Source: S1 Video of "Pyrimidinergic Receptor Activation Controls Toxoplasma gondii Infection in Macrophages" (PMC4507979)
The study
The authors infect mouse peritoneal macrophages in culture with tachyzoites of the parasite Toxoplasma gondii (RH strain), add extracellular nucleotides such as UTP or UDP, which act on P2Y receptors, and test what this does to the infection.

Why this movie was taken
To watch live infected macrophages around the time of UTP treatment. Macrophages (most assays use BALB/c mice) were infected for 2 h, then given 100 µM UTP. Imaging is phase contrast according to the methods, 63x 1.4 NA objective, at 37°C and 5% CO2; greyscale, no fluorescent marker. The methods say cells were observed for 2 min before UTP and then imaged for 10 min at 12 frames/min (5 s apart); the caption says recording began immediately after treatment. The first frame has no label and the last is labelled "UTP"; the two seem to show different fields. It is unsure whether the unlabelled part is an untreated culture or the period before UTP. No clock or scale bar is visible in these frames.

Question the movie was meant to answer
Do the parasites or the macrophages change in position, shape or movement after UTP, and if so, when and where?

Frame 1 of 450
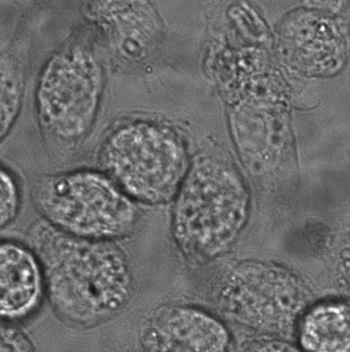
These are mouse peritoneal macrophages, phagocytes that crawl, ruffle and digest what they engulf, about 2 h after meeting *Toxoplasma* tachyzoites. In other work, tachyzoites glide into a host cell by their own actin-myosin motor and settle in a parasitophorous vacuole that avoids fusing with lysosomes. At 2 h most should not yet have divided, so a vacuole would usually hold one slim parasite. UTP acts on macrophage P2Y receptors such as P2Y2 and P2Y4, which typically release stored calcium through phospholipase C. Calcium rises inside tachyzoites are known to trigger motility and egress, so the experiment asks whether a host signal disturbs the parasite's niche.

The macrophages look intact and attached: some are compact and rounded, while others are spread thin, including a long cell with a granule-rich body and a flat, clearer extension. Their cytoplasm is crowded with granules and vesicles, and thin, irregular margins on several cells suggest lamellae or ruffles. At one end of the long cell lies a narrow, elongated, sharply outlined body, probably a tachyzoite in or against its host, although without a parasite marker a host vacuole or fold is possible. This unlabelled frame gives a starting arrangement, perhaps untreated; movement cannot yet be judged.

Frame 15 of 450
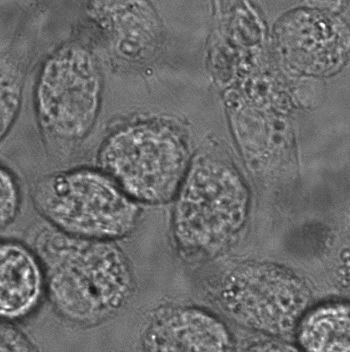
The macrophages keep working in place: their bodies and contacts barely shift while their edges and interiors remodel. Actin-driven ruffling probably explains the changing fringe on the central cell and the small rounded folds appearing at the lower end of its right-hand neighbour. Granules rearrange within several cells, and a round vesicle becomes distinct at the flank of the long macrophage, consistent with organelle traffic or fluid uptake, though movement through focus could contribute. Beside that cell, a thin, arc-edged membrane sheet becomes a smaller, rounded pale lobe, probably a lamella or bleb drawing back.

The slender body at the long cell's end now looks shorter and broader. Tachyzoites are held in shape by subpellicular microtubules, so a parasite would more likely have tilted than deformed; a host fold or vacuole is also plausible, making my earlier identification less secure. No parasite can be seen leaving a cell. Each recorded image is held for about six frames, so these changes come in only two jumps and show steps rather than speeds.

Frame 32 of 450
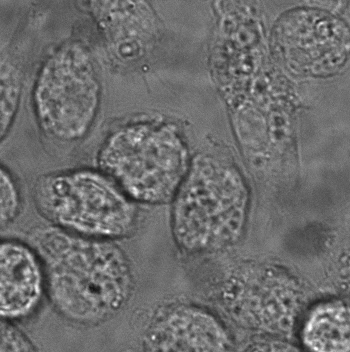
The macrophages stay anchored while their cortical actin and membranes keep turning over. Beside the long macrophage, the rounded pale lobe seen earlier disappears, leaving a short thin projection at about the same place. This supports withdrawal of a lamella or bleb, with the projection probably a retraction fibre or filopodium. The central cell's upper margin becomes notched, and the small folds at its right-hand neighbour's lower end smooth out, as expected of ruffles that form and collapse.

Inside the long cell, granules regroup around its clear oval region, probably the nucleus, and the vesicle at its flank is no longer distinct, through transport, fusion or movement out of focus. The presumed tachyzoite's sharp sides have given way to a rounded compartment with a dark centre, so a vacuole or fold now seems likelier. In the cell below the central one, a refractile vesicle stays in place while linear folds sharpen along its edges. No egress is visible. If untreated, this is baseline activity.

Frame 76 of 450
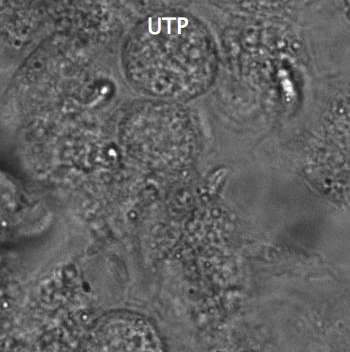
The recording now moves to UTP-treated macrophages in a different field, where a parasite is clearly mobile. A slim, crescent-shaped body with one tapered end, very probably a tachyzoite, sits at the edge of the granular central macrophage. It first lies across the margin, then swings to point obliquely away from the cell, and finally stands steeper and looks shorter while its base stays near the host. Its curved form is kept, as expected of a microtubule-braced parasite pivoting by its actin-myosin motor. The shortening could be tilting or slipping back under the host edge. Because its start was not seen, egress, invasion and surface attachment all remain possible.

A highly refractile elongated body in the upper-right macrophage also lengthens and tilts, while the slender oval in the thin lower region stays put. UTP-triggered calcium signalling could drive such motility, but the flatter, more granular macrophages here cannot be attributed to UTP, since these are not the earlier cells.

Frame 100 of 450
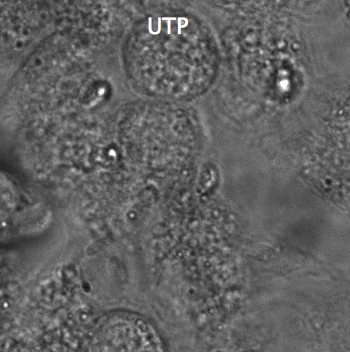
Two parasite-like bodies keep pivoting in place while the macrophages around them barely move. At the central macrophage's edge, the presumed tachyzoite first shows a longer, sharply outlined profile with a blunt tip, swings more upright, then abruptly becomes a short, dark-rimmed oval against the same host margin. A microtubule-braced cell is unlikely to shrink this quickly, so it has probably tipped toward end-on. Pivoting on a fixed base resembles tachyzoite twirling, which in other work is powered by actin-myosin and promoted by calcium; slipping partly under the host edge also remains possible.

In the upper-right macrophage, the bright elongated body shortens to a compact spot, turns oblique, then stands upright again, while a small granule beside it stays nearly still. This reversal favours a rigid body rotating in three dimensions over one that grows or divides, though its identity as a parasite is less certain. Neither body leaves its site, so motility is visible but egress is not; without an untreated view of these cells, UTP's role stays unproven.

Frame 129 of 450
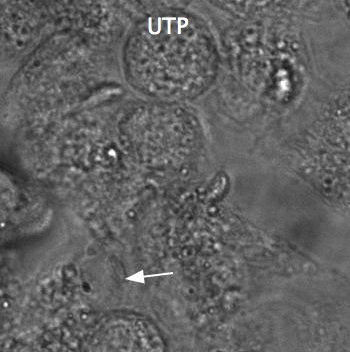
A third tachyzoite-like body now shows itself as mobile. Beside the round upper macrophage, a compact, highly refractile body abruptly becomes a long, thin crescent reaching toward that cell, then straightens. A microtubule-braced parasite would hardly lengthen this fast, so it has probably tipped from nearly end-on to lying flat, by gliding or twirling on its actin-myosin motor.

The tachyzoite at the central macrophage's margin shows a slim upright arc, then leans outward with its base still at the host edge. The upper-right body tilts, becomes compact and stands up again. Such turning without departure suggests motors working against persistent attachment.

Granules in the central macrophage regroup near the parasite's base, and a straight edge sharpens along its flank, perhaps a lamella under tension, though a focus change could contribute. The authors' arrow now marks the slender oval in the thin lower region, a likely tachyzoite, which has barely moved. No egress is visible yet.

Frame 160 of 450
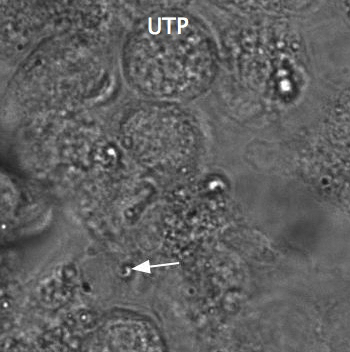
The tachyzoite marked by the authors, which had barely moved until now, joins the motile ones. It stays a faint slender oval in the thin lower region, loses its clear outline, then abruptly becomes a small, highly refractile crescent and finally a compact spot. A rigid parasite has probably swung from lying flat to nearly end-on, perhaps at the start of calcium-driven motility; a focus shift may exaggerate its brightness. It remains close to its starting site, so this could precede egress but does not show it.

The parasite at the central macrophage's margin arcs upward, straightens obliquely outward, then tips into a bright, compact profile, still anchored at the host edge. The one beside the round macrophage swings steeper and curves again.

The straight flank of the central macrophage gives way to a shorter, lobed margin, probably a lamella retracting. Inside the cell mass, a rod ending in a round vesicle becomes clearer, possibly another parasite or simply a structure coming into focus.

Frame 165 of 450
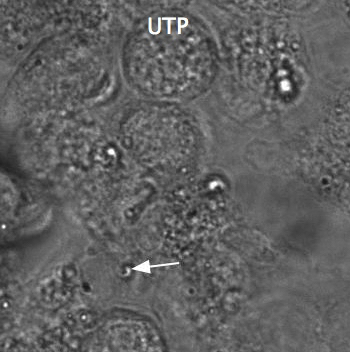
Neither the parasites nor the macrophages visibly change over this interval: the tachyzoite marked by the authors stays a compact spot in the thin lower region, the one at the central macrophage's margin stays tipped into its bright, short profile, and every host granule keeps its place. Living macrophages constantly jostle their granules, so stillness this complete most likely means that one recorded image is being repeated, as earlier in the movie, rather than that the parasites' actin-myosin motors have paused. It therefore neither supports nor weakens the idea that the marked tachyzoite is becoming motile, and no egress has been seen.

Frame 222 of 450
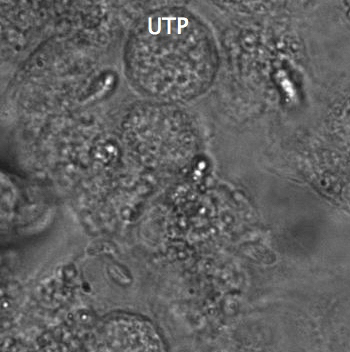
The marked tachyzoite lies flat again, so its earlier shrinkage was a tilt rather than the start of escape. From a compact spot it becomes a short crescent, then abruptly a slim, textured oval close to its original site in the thin lower region. This return to form fits a rigid, microtubule-braced parasite rocking by its actin-myosin motor.

The tachyzoite at the central macrophage's margin is the most active: it unfolds into an arc, points obliquely outward, curves the other way, stands upright, then shortens against the rounded macrophage above. Its body has shifted toward that neighbour, perhaps by a short glide, but it remains at the host border. The parasite beside the round upper macrophage straightens late, showing a bright tip.

The central macrophage meanwhile spreads a lobed, vesicle-containing margin along its outer flank, probably through actin-driven protrusion. Whether parasite contact or UTP prompts this is unknown, and no completed egress is visible.

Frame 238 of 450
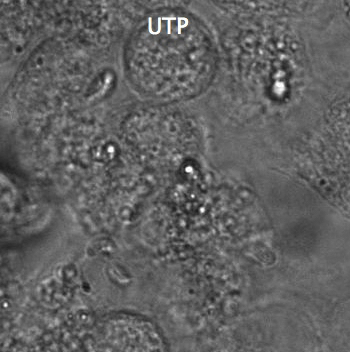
The tachyzoite at the central macrophage's margin stops swinging outward and stands almost end-on, tucked into the junction with the rounded macrophage above. Its short double-spotted profile shifts inward from the free edge and collapses to one bright point with a dark rim, then holds there with only a slight tilt. A rigid parasite pivoting upright, with a short glide along the host border, would explain this. Moving inward argues against departure at this moment and leaves entry, or slipping beneath a host margin, possible, but the view cannot show whether a membrane encloses it.

The upper-right body turns from oblique to upright and becomes more compact, while the marked tachyzoite stays flat in place. In the macrophage left of the rounded one, a cluster of refractile spots condenses to one dominant spot, perhaps another parasite tilting or granules regrouping.

The central macrophage's thin outer flank broadens into a smoother margin, continuing its probable actin-driven spreading. No egress is visible.

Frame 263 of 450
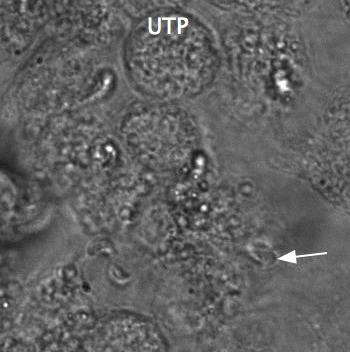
The tachyzoite at the junction with the rounded macrophage resumes pivoting: after holding end-on, it lengthens into an upright two-spotted body, leans obliquely outward, then swings upright. Its quick reappearance shows that the earlier collapse was mostly tilt, which weakens the suggestion that it was entering. The upper-right body rocks similarly, tipping oblique and then shortening, while the parasite beside the round macrophage extends a longer curved tail. The oval in the thin lower region becomes a shorter crescent without leaving its place.

The central macrophage's smooth outer margin disappears early, leaving a distinct round vesicle near its former line, probably through lamellar retraction, though a focus change could contribute. The authors' arrow now marks an oval, sharply bounded body at the lower end of that flank. I treated this vesicle-containing lobe as host protrusion, but it may hold a tachyzoite or its vacuole at the host edge. It changes outline slightly but stays put, so it may be poised to exit; no egress is visible.

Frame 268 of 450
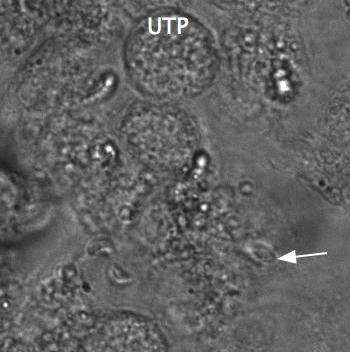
The marked body at the central macrophage's flank now looks more like a tachyzoite. After no change at first, a single step turns its uneven, lobed outline into a slimmer, sharply bounded oval with tapered ends, at the same site. A rigid parasite rolling or tilting flat would do this, as would the host membrane around it drawing tighter; the outline alone cannot separate a bare parasite from one in a vacuole. It has not left the cell.

In the same step the macrophage's thin margin between the round vesicle and this body becomes smoother and broader, and an arc appears beside the vesicle. This suggests that its lamella is spreading again after the earlier retraction, probably by actin-driven protrusion, though a slight focus change could contribute.

The upper-right body resolves into two stacked bright spots, consistent with further rocking, while the parasites at the junction and beside the round macrophage shift only slightly. No egress is visible.

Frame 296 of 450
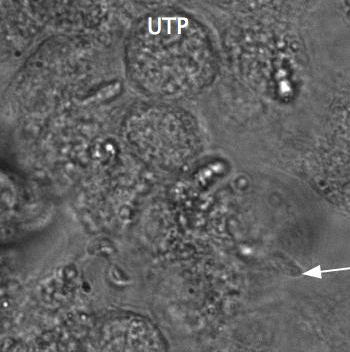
The body the authors marked at the central macrophage's flank has now probably begun to leave: this is the best candidate for egress so far. It first holds its site while its outline lengthens and its inner end brightens. Then, in a single step, a fainter, slimmer oval lies roughly a body length further out, tip pointing away from the cell, with a compact refractile spot left near the old site. A tachyzoite gliding outward by its actin-myosin motor would explain this, the spot perhaps being vacuole or host membrane left behind. However, the macrophage's thin margin also seems to extend outward, so the parasite may still lie under or within that sheet; release is not proven.

In the same step the junction tachyzoite, which had shortened toward end-on, swings obliquely outward. The one beside the round macrophage arches and then straightens. The tachyzoite in the thin lower region stays put, so motility differs between parasites sharing the same UTP.

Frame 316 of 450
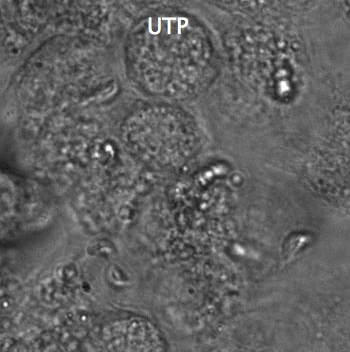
The marked tachyzoite moves a little further out, but the host margin moves out with it, so egress remains possible rather than shown. The parasite first rocks, its tip swinging up, then down, while its body stays a faint, smooth oval at the lower edge of the thin margin. It then shifts slightly outward, swings steeply upward and becomes a textured, strongly refractile crescent. Finally it shortens with one bright end while a tapered end still points back toward the host. A rigid parasite lifting its front while anchored at its rear, driven by actin-myosin, would do this. The sharper contrast could mean that it has risen clear of host membrane. However, the macrophage has bulged out alongside it into a rounded, granule-poor dome whose edge reaches about as far as the parasite's tip, so tilting beneath that membrane fits as well. The dome could be a bleb filled by cytoplasmic pressure or an actin-driven lamella.

The refractile spot at its former site grows a faint tail. The parasite beside the round macrophage had the same spot-and-tail look before it tipped flat, so this is probably another tachyzoite seen nearly end-on, though stretched vacuole or host membrane is possible.

The parasite beside the round macrophage narrows and curves; the junction tachyzoite only bends slightly, still attached. Complete separation of the marked parasite is not yet shown.

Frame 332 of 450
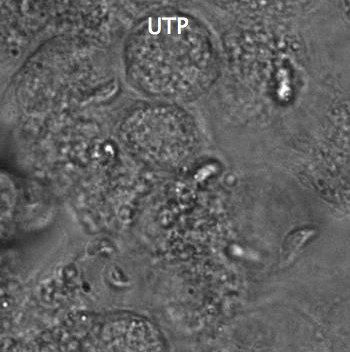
The marked tachyzoite stays outside the central macrophage's granular body but makes no further progress, so any exit seems paused or tethered. In one step its bright, compact profile becomes a flatter, longer, leaf-shaped outline, with one end pointing outward and a tapered tail still aimed at the host. A rigid parasite settling from a tilt would do this. The loss of contrast fits such a tilt better than release from a membrane, and the thin curved edge beside it could be its own border or a membrane fold still draped over it. The refractile spot and its faint tail persist at the old site.

The junction tachyzoite swings from an arch to a steep, straight rod, then back to a shorter oblique form with its base held at the host edge, so its motor still works against attachment. The neighbouring round vesicle barely shifts, while granules regroup near the parasite's base. Deeper in the central macrophage, a dark-rimmed bright body newly appears beside a rounded, probably nuclear, outline; it could be a regrouped granule cluster or another tachyzoite coming into view. The upper-right body lengthens upright, consistent with further rocking. Complete release is still not shown.

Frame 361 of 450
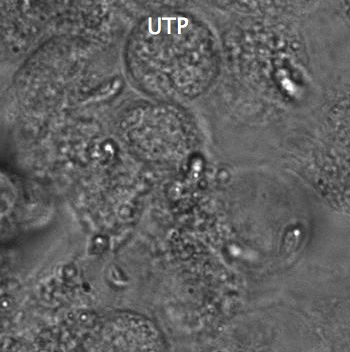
A tachyzoite now probably travels through the central macrophage's territory, the clearest journey so far. A curved, refractile body appears along the rounded, probably nuclear, outline beside the granules and slides past it. It then reaches the border of the thin lower region, where it meets the spotted body as a bent, pinched profile. It covers about one body length in three images, and the zone beside the nucleus then regains its earlier look, so this is displacement rather than pivoting. In other work, tachyzoites constrict transiently as they pass the junction with a host membrane during invasion (PMC6893294). The pinch may therefore mark a squeeze through a membrane, but two touching bodies would look similar. The newcomer finally lies as a slim, pale oval beside a dark-rimmed spot, perhaps the spotted body tipped end-on.

The marked flank tachyzoite does not advance. It swings from a leaf-shaped, outward tilt to a steep, textured oval, then gains a bright spot at its outer end, probably from another tilt. A rounded host edge passes around its outer side, bounding a granule-poor dome about two parasite lengths across. The parasite therefore probably lies within or beneath a bleb or lamella, with egress stalled. The refractile spot and its tail persist at the old site.

The junction tachyzoite arches far outward, then abruptly stands short and upright, still attached. No parasite visibly separates from its host.

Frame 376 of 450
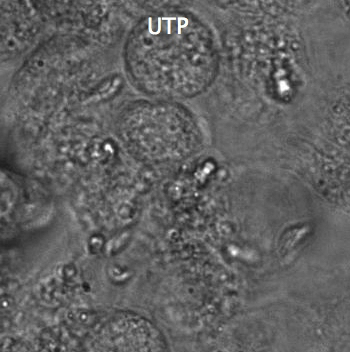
The tachyzoites keep turning on the spot without leaving, so the marked flank parasite's egress still looks stalled. It first holds its steep tilt, then leans obliquely outward as a longer leaf-shaped profile, its tapered end still aimed at the host. Its tip now reaches about where the rounded edge around its outer side lay, and the edge is hard to see just there. The rest of the dome keeps its outline, so the tip has probably come up against the dome's wall rather than the host sheet drawing back. The refractile spot and tail at the old site persist.

The junction tachyzoite rocks upright, compacts, then swings outward until its tip nears the round vesicle. The upper-right body turns gradually from oblique to upright. The crescent in the thin lower region rotates flat within a faint rounded outline, perhaps a vacuole that lets it turn but not advance. At the border beside it, the newcomer and the spotted body merge into one long bent streak, break into spots, then separate again into a dark-rimmed spot next to a slim oval. This is best read as two tachyzoites turning against each other, both held at the border for now.

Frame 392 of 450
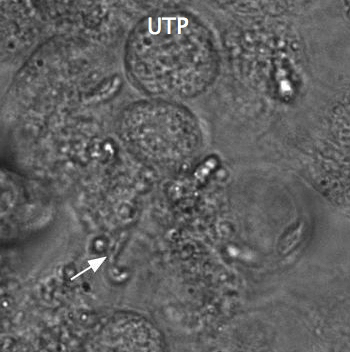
The tachyzoite that recently reached the border of the thin lower region, now marked by the authors, keeps turning there. Beside the dark-rimmed spot, its slim oval first narrows and bends, then in a second step swings steeper and becomes a sharp-sided rod. Its lower tip reaches slightly toward the neighbouring crescent, while its upper end stays near the host margin. A rigid parasite rolling and pivoting by its actin-myosin motor would explain this, perhaps with a short glide. The dark-rimmed spot keeps its place, which strengthens the reading of two separate bodies. Whether this is early egress cannot be told, since no membrane crossing is visible.

The tachyzoite at the central macrophage's flank also swings steeper, and the rounded edge around its outer side is again distinct, with a fine concentric line. The edge lies where it did before, so the dome has neither grown nor withdrawn; the tip that had hidden it has simply swung aside, leaving the parasite still at or under the host margin. The junction tachyzoite lengthens obliquely outward, still anchored. No parasite separates.

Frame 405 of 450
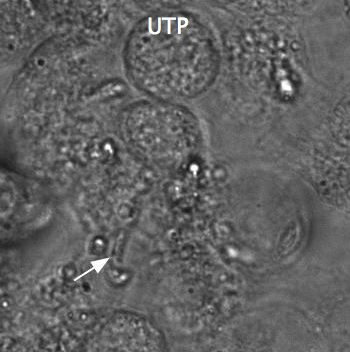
The newly marked tachyzoite turns back and forth beside the dark-rimmed body without advancing, so its movement looks more like pivoting than the start of egress. In one step its slim rod leans over into a broader, leaf-shaped profile, tapered end against that neighbour, and after a hold it stands steep again as a straight-sided rod. Since its lower end returns to about the same place, the short glide I suggested is not supported. A rigid parasite rolling and swinging by its actin-myosin motor fits. The neighbour briefly elongates and then rounds up, perhaps a second parasite rocking.

The junction tachyzoite abruptly loses its outward-leaning length and shrinks to a bright, dark-rimmed point near the host edge, probably tipped end-on over its anchored base again. The central macrophage's rounded margin persists around the flank tachyzoite, which steepens within a closer second outline, perhaps vacuole or host membrane. That favours enclosure, though focus could create the outline. No parasite separates.

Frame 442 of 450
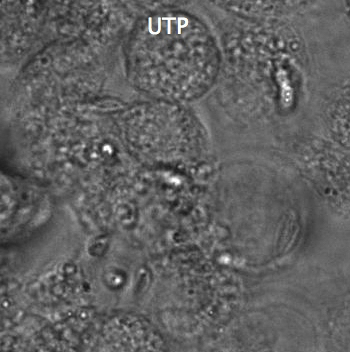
The newly marked tachyzoite leaves its site and very probably glides to the edge of the next macrophage, the strongest case for egress so far and a revision of my reading of mere pivoting. Its steep rod leans over beside the dark-rimmed body, then fades as its lower end reaches toward the crescent. In the next single step its site is empty, and a faint, slim oval lies past the crescent against the upper margin of the round macrophage below. The authors' arrow moves there too. Nothing like that oval was there before, and the neighbours stay sharp and in place, so a focus change is unlikely. The jump is about one and a half body lengths; if a tachyzoite is 7 µm long and images are 5 s apart, that is roughly 2 µm/s, near the top speed measured for RH tachyzoites in a 3D gel (PMC3906025). Its faintness suggests that it now lies slightly out of focus. It rests there, perhaps attached to a new host, but no membrane crossing is seen, so its exit is inferred.

In the last step the oval is gone from that margin, and a slim upright oval stands beside the lower crescent, now a compact spot; it may be the same parasite moved back. Many host granules and margins shift too, suggesting a longer time gap. The junction tachyzoite lengthens obliquely outward, then lies nearly flat, further inward along the host border. The flank tachyzoite remains inside the rounded dome, whose lower edge is now clearer, supporting stalled exit.

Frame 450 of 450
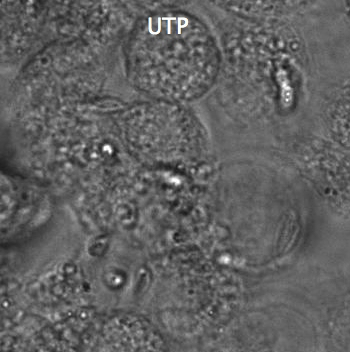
Neither the tachyzoites nor the macrophages visibly change as the recording ends. Even the host granules keep exactly the same arrangement, so this is most likely one image held to the end rather than a pause in the parasites' actin-myosin motors.

The system is therefore left as last described. The flank tachyzoite still lies inside the central macrophage's rounded dome, and the junction tachyzoite is still flat along the host border. The newly marked parasite remains absent from its site beside the dark-rimmed body, and whether the slim oval beside the lower crescent is the same cell is not settled. Across the movie, the UTP-treated field shows several tachyzoites pivoting vigorously on fixed sites, one shifting outward with the host margin around it, and one probably travelling from beside the central macrophage's nucleus to its border and then on to the edge of the next macrophage. The macrophages stay attached and intact. A membrane crossing was never seen directly, and without earlier views of these cells the motility cannot be firmly credited to UTP.

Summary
*Toxoplasma* tachyzoites move by an actin-myosin motor, and in other work calcium promotes both motility and egress. Macrophage P2Y receptors release calcium when they bind UTP, a possible link that this movie does not measure. Times are frame numbers; each recorded image is held for about six frames, so the UTP field holds 65 images, about five and a half minutes if they are 5 s apart, with a probable longer gap before the last one.

In the unlabelled field (1-57), macrophages ruffle and move granules while anchored, and no parasite is clearly motile. In the UTP field (58-450), several slim, rigid bodies, very probably tachyzoites, repeatedly tilt, lengthen and shorten near fixed sites. Pivoting on a held base resembles twirling, in which a tachyzoite spins upright on its posterior end (PMC3906025). The junction parasite swings outward many times but finally lies along the host border (442). The flank parasite, marked from 250, shifts outward by nearly a body length at 292, while a granule-poor host dome grows around it, then stalls at the dome's wall (340-450). Another probably moves from beside the central macrophage's nucleus to its border (334-357), turns there, is marked from 382, and at 424 very probably glides about one and a half body lengths to the edge of the next macrophage. The macrophages stay attached and look intact.

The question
Largely answered for movement, not for cause. In the UTP field, tachyzoites clearly change orientation and apparent shape from its first images (58-442), mostly at host edges and probably by tilting rather than deforming. Changes of position are fewer: the flank parasite shifts outward (292-316), the junction parasite moves along its border, and one parasite probably travels from deep in a host to its border and on to a neighbour (334-424). Macrophages remodel their margins and granules, and one bulges out broadly, but they do not migrate. Egress is strongly suggested for the travelling parasite, but no frame shows a membrane being crossed. When the response began cannot be told, because treatment time is not shown. The unlabelled frames show another field and only ten images, so UTP cannot be credited as the cause.

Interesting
1. A broad, granule-poor host dome grows out around the flank tachyzoite (about 250-340) and then keeps its size, about two parasite lengths across. It could be a bleb or lamella holding back the parasite, or one that the parasite pushes out. Its growth is fairly sure, enclosure moderately so. Image F-actin and host membrane in 3D, and stain surface SAG1 without permeabilisation to identify exposed parasites.

2. Tachyzoites sharing the same UTP differ: one travels, some pivot vigorously in place, and the crescent in the thin lower region mostly rocks at its site. Attachment, vacuole state or calcium may differ. The variation is clear, its cause a guess. Follow calcium reporters in parasite and host together, with matched untreated cells and P2Y-deficient macrophages.

3. A refractile spot with a faint tail appears at the flank parasite's old site (292-316) and remains to the end. The parasite beside the round macrophage looked the same before it unfolded into a crescent at 112, so this is probably a second tachyzoite seen end-on; leftover vacuole or host membrane is possible. Confidence is moderate. Label vacuole membrane and parasites with different fluorescent markers.

